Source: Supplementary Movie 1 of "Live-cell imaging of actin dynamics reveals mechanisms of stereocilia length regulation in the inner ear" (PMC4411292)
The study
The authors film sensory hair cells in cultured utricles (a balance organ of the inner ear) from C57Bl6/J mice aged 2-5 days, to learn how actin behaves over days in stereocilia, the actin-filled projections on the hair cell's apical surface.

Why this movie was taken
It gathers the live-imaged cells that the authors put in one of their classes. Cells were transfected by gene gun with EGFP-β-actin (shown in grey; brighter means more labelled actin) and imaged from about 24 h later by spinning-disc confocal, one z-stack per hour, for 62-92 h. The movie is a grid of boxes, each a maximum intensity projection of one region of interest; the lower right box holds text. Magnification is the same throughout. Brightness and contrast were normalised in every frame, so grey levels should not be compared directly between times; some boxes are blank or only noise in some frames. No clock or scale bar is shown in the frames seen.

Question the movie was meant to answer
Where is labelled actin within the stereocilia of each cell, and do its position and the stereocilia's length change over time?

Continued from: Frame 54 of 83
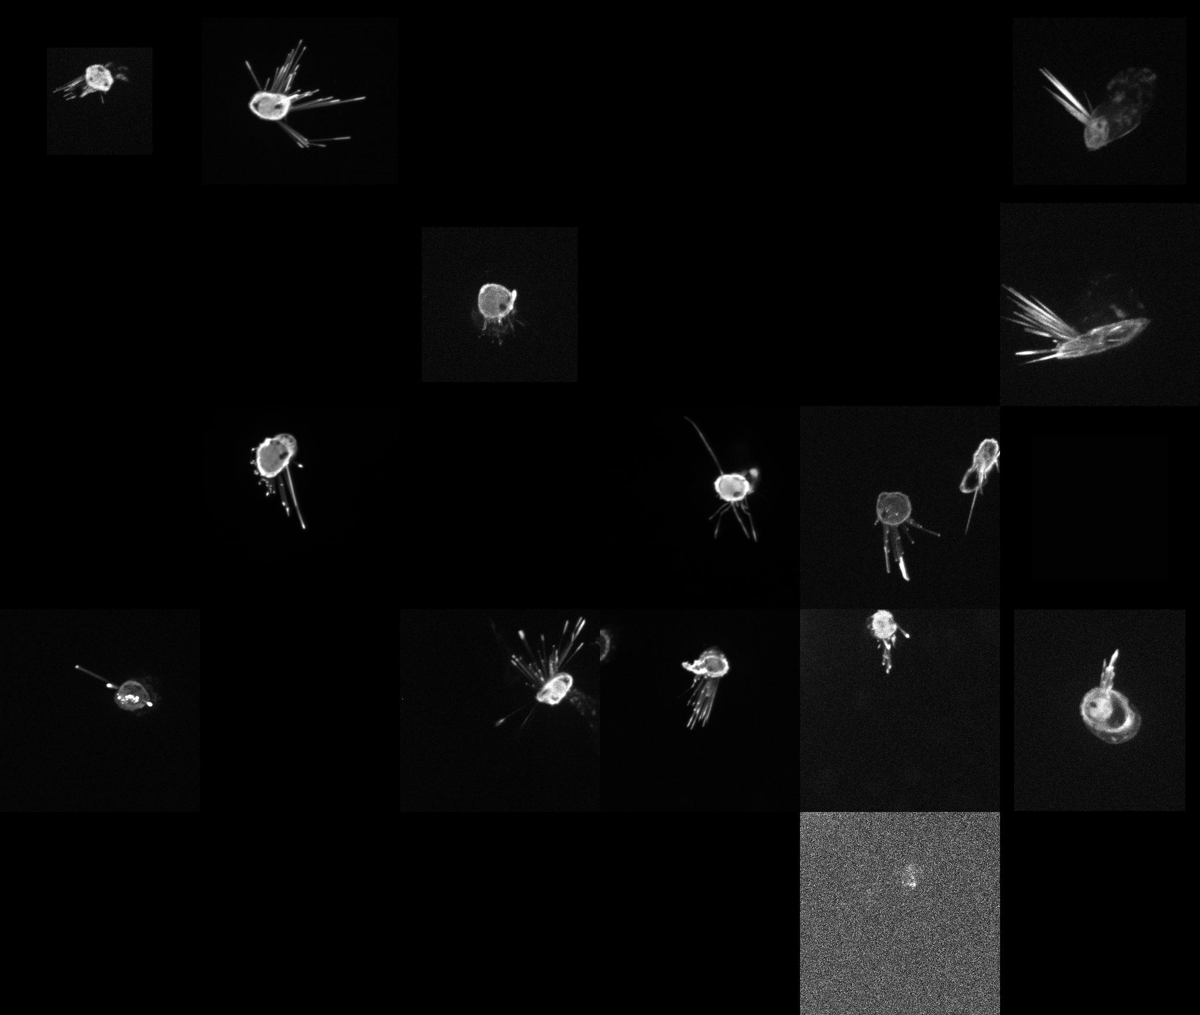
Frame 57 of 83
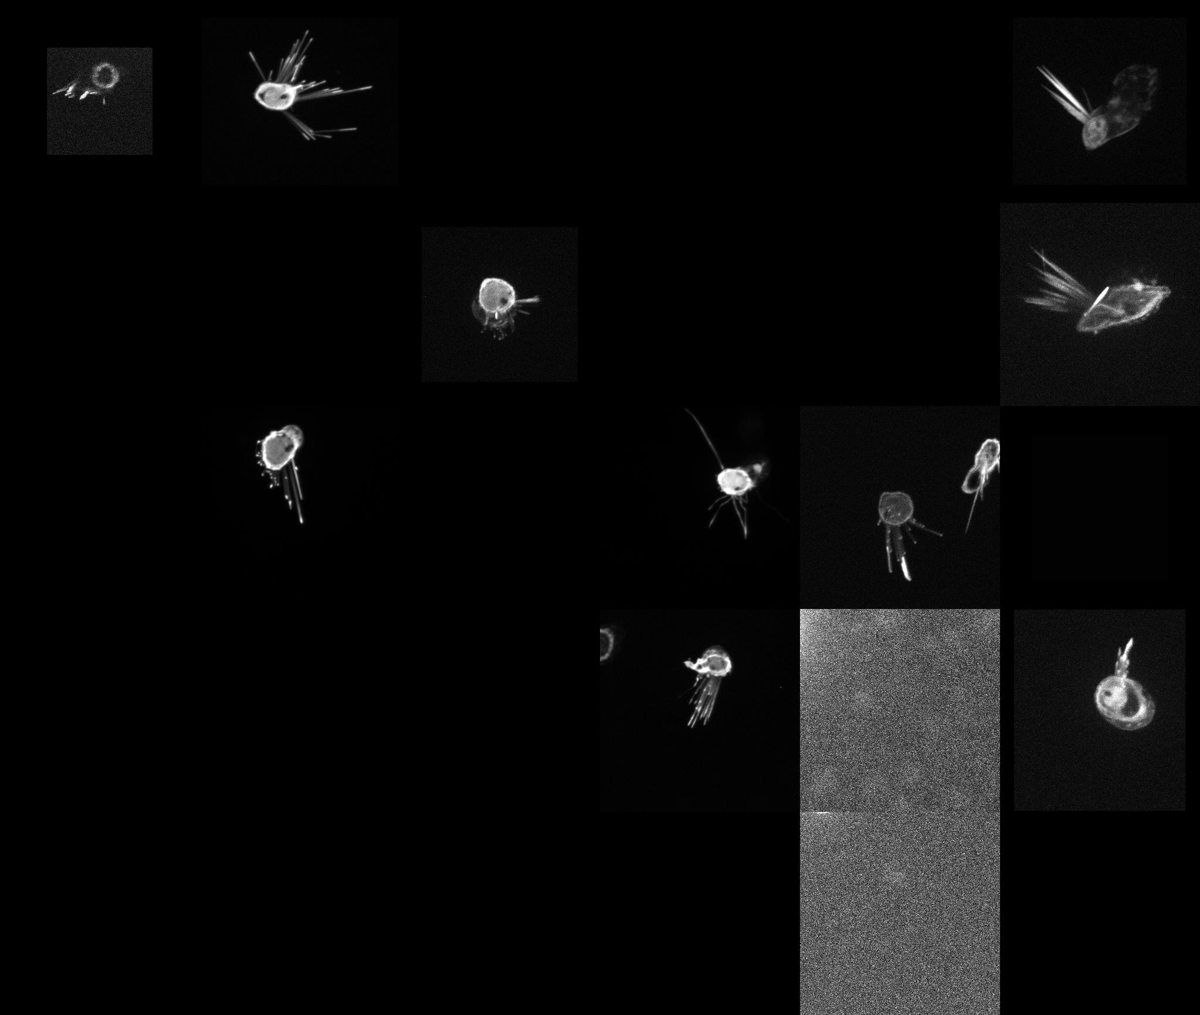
The surviving hair cells keep actin at its established sites about 56 hours in: the second third-row cell retains separate tip spots above dim shafts, and the fifth keeps its spots and one broad, strongly labelled distal end at unchanged length.

The third second-row cell's folded stereocilium projects sideways again within an hour, is lost from view in the next, then reappears foreshortened. Elongation that fast is implausible, so this favours pivoting at the base and makes the true shortening I left open at frame 54 unlikely. In the last second-row cell, the lower stereocilia swing away from the main group, give way to a bright spot on the apex, perhaps an end-on view, and then to a straight rod across it. Stiff cores rotating about their bases would explain this.

The fifth fourth-row cell slides past its region's edge while blurring, so drift is likelier than death. The first top-row cell top abruptly dims to a ring while its stereocilia persist, suggesting a depth shift, though loss of apical actin remains possible.

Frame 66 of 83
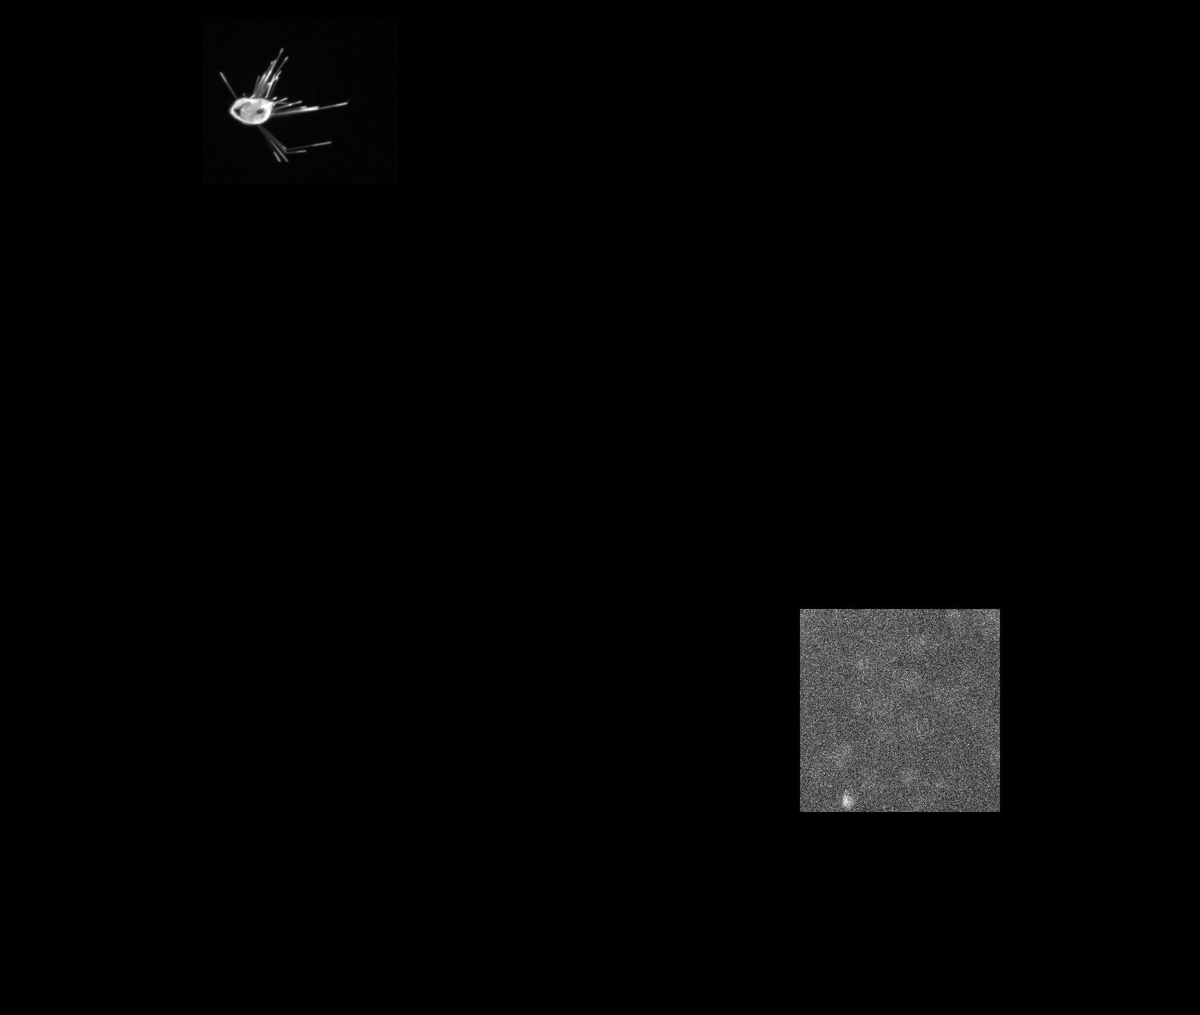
The second top-row hair cell now carries the main evidence, and at about 65 hours it still keeps its actin placement. Its upper group and long lateral stereocilia span essentially the same distance as nine hours earlier, with brighter ends and unevenly labelled shafts, while a few on its lower side reach about 8–10% further. Growth thus remains limited to some members of the bundle. The fifth third-row cell keeps its broad labelled end until its recording stops at about 61 hours; in its last two hours its cell top shrinks and all its stereocilia shorten in view together, as whole-cell tilt or contraction would do. Label that stays distal well beyond a two-day cycle fits a stable core with exchange near the tip.

In the last second-row cell, the rod lying across the apex swings clear to the bundle's side within an hour, supporting pivoting. The first top-row cell's stereocilia nearly vanish, leaving a faint ring, so degeneration is now likelier than I suggested, though defocus remains possible.

In the fifth column's bottom-row region, the speckled remnant of the cell that collapsed at about 46 hours persists without stereocilia until that recording stops. Most other regions go blank, probably because recordings ended.

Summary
Stereocilia are crosslinked bundles of parallel actin filaments, with their barbed ends at the tip and their roots in the cuticular plate. In utricular hair cells, EGFP-β-actin marked where recently made actin had joined them. From 0 to about 50 h, many cells kept compact tip spots above dim shafts, while other stereocilia stayed filled. Against this steady background, individual stereocilia lengthened: in the third third-row cell one strongly labelled stereocilium reached about 19% further by 50 h, its immediate neighbours only 1–7%; in the third top-row cell one grew by about 85% between 10 and 51 h. A core treadmilling through in two days should have filled with label.

Most rapid swings of stereocilia looked like tilt or stiff cores pivoting at their bases; most sudden jumps of whole cells were recentring of the recording. Some cells probably died: the second second-row cell vanished within an hour at about 35 h, and the first second-row and last bottom-row cells condensed and broke up between 41 and 46 h. All but the second top-row region were blank after 65 h, probably because recordings had ended. That cell lasted to 82 h with its core still unevenly labelled.

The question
The movie answers this largely. Labelled actin sits mainly at tips in many stereocilia, along the shafts of others, and in cuticular plates and cell borders. Frames 1, 19, 31 and 51 show persistent distal spots in the third third-row cell; frames 1, 66 and 83 show the longest-followed cell. No basal advance of label was seen, which favours a stable core. Later work agrees that the treadmill reading of early fixed-tissue data does not hold and that new actin enters mainly at tips [PMC12215623, PMC10259482].

Most stereocilia kept their length, but elongation of some was visible and asynchronous: neighbours in the same bundle stayed nearly constant, which whole-cell tilt would not produce. In the longest-followed cell, stereocilia on the lower side reached about a third further between frames 50 and 83. Projection still hides small changes. Steady spots do not prove exchange, because retained labelled actin would look the same. Growth and turnover need three-dimensional length measurements and photobleaching.

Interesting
1. In the fifth third-row cell, a shorter stereocilium beside the tallest brightens at about frame 27. Its labelled zone then extends toward the tip by frame 41 while its basal edge stays put and the tallest keeps its reach; the two merge into one broad labelled end. This probably is one stereocilium elongating alongside another; moderately sure, because overlap hides the boundary. Follow it in z-stacks with a membrane marker.

2. Filled and tip-spotted stereocilia coexist within one bundle (second third-row cell, frames 1–52). Individual stereocilia probably differ in when they assembled or thickened; moderately sure. Pulse-label actin and compare label with width by electron microscopy.

3. The fourth third-row cell bears a long, curved actin projection opposite its other projections at frame 52. It may be a bent or damaged stereocilium, or a filopodium-like process; low confidence. Fix and stain it for stereociliary crosslinkers, such as espin, and for tubulin to exclude a kinocilium.

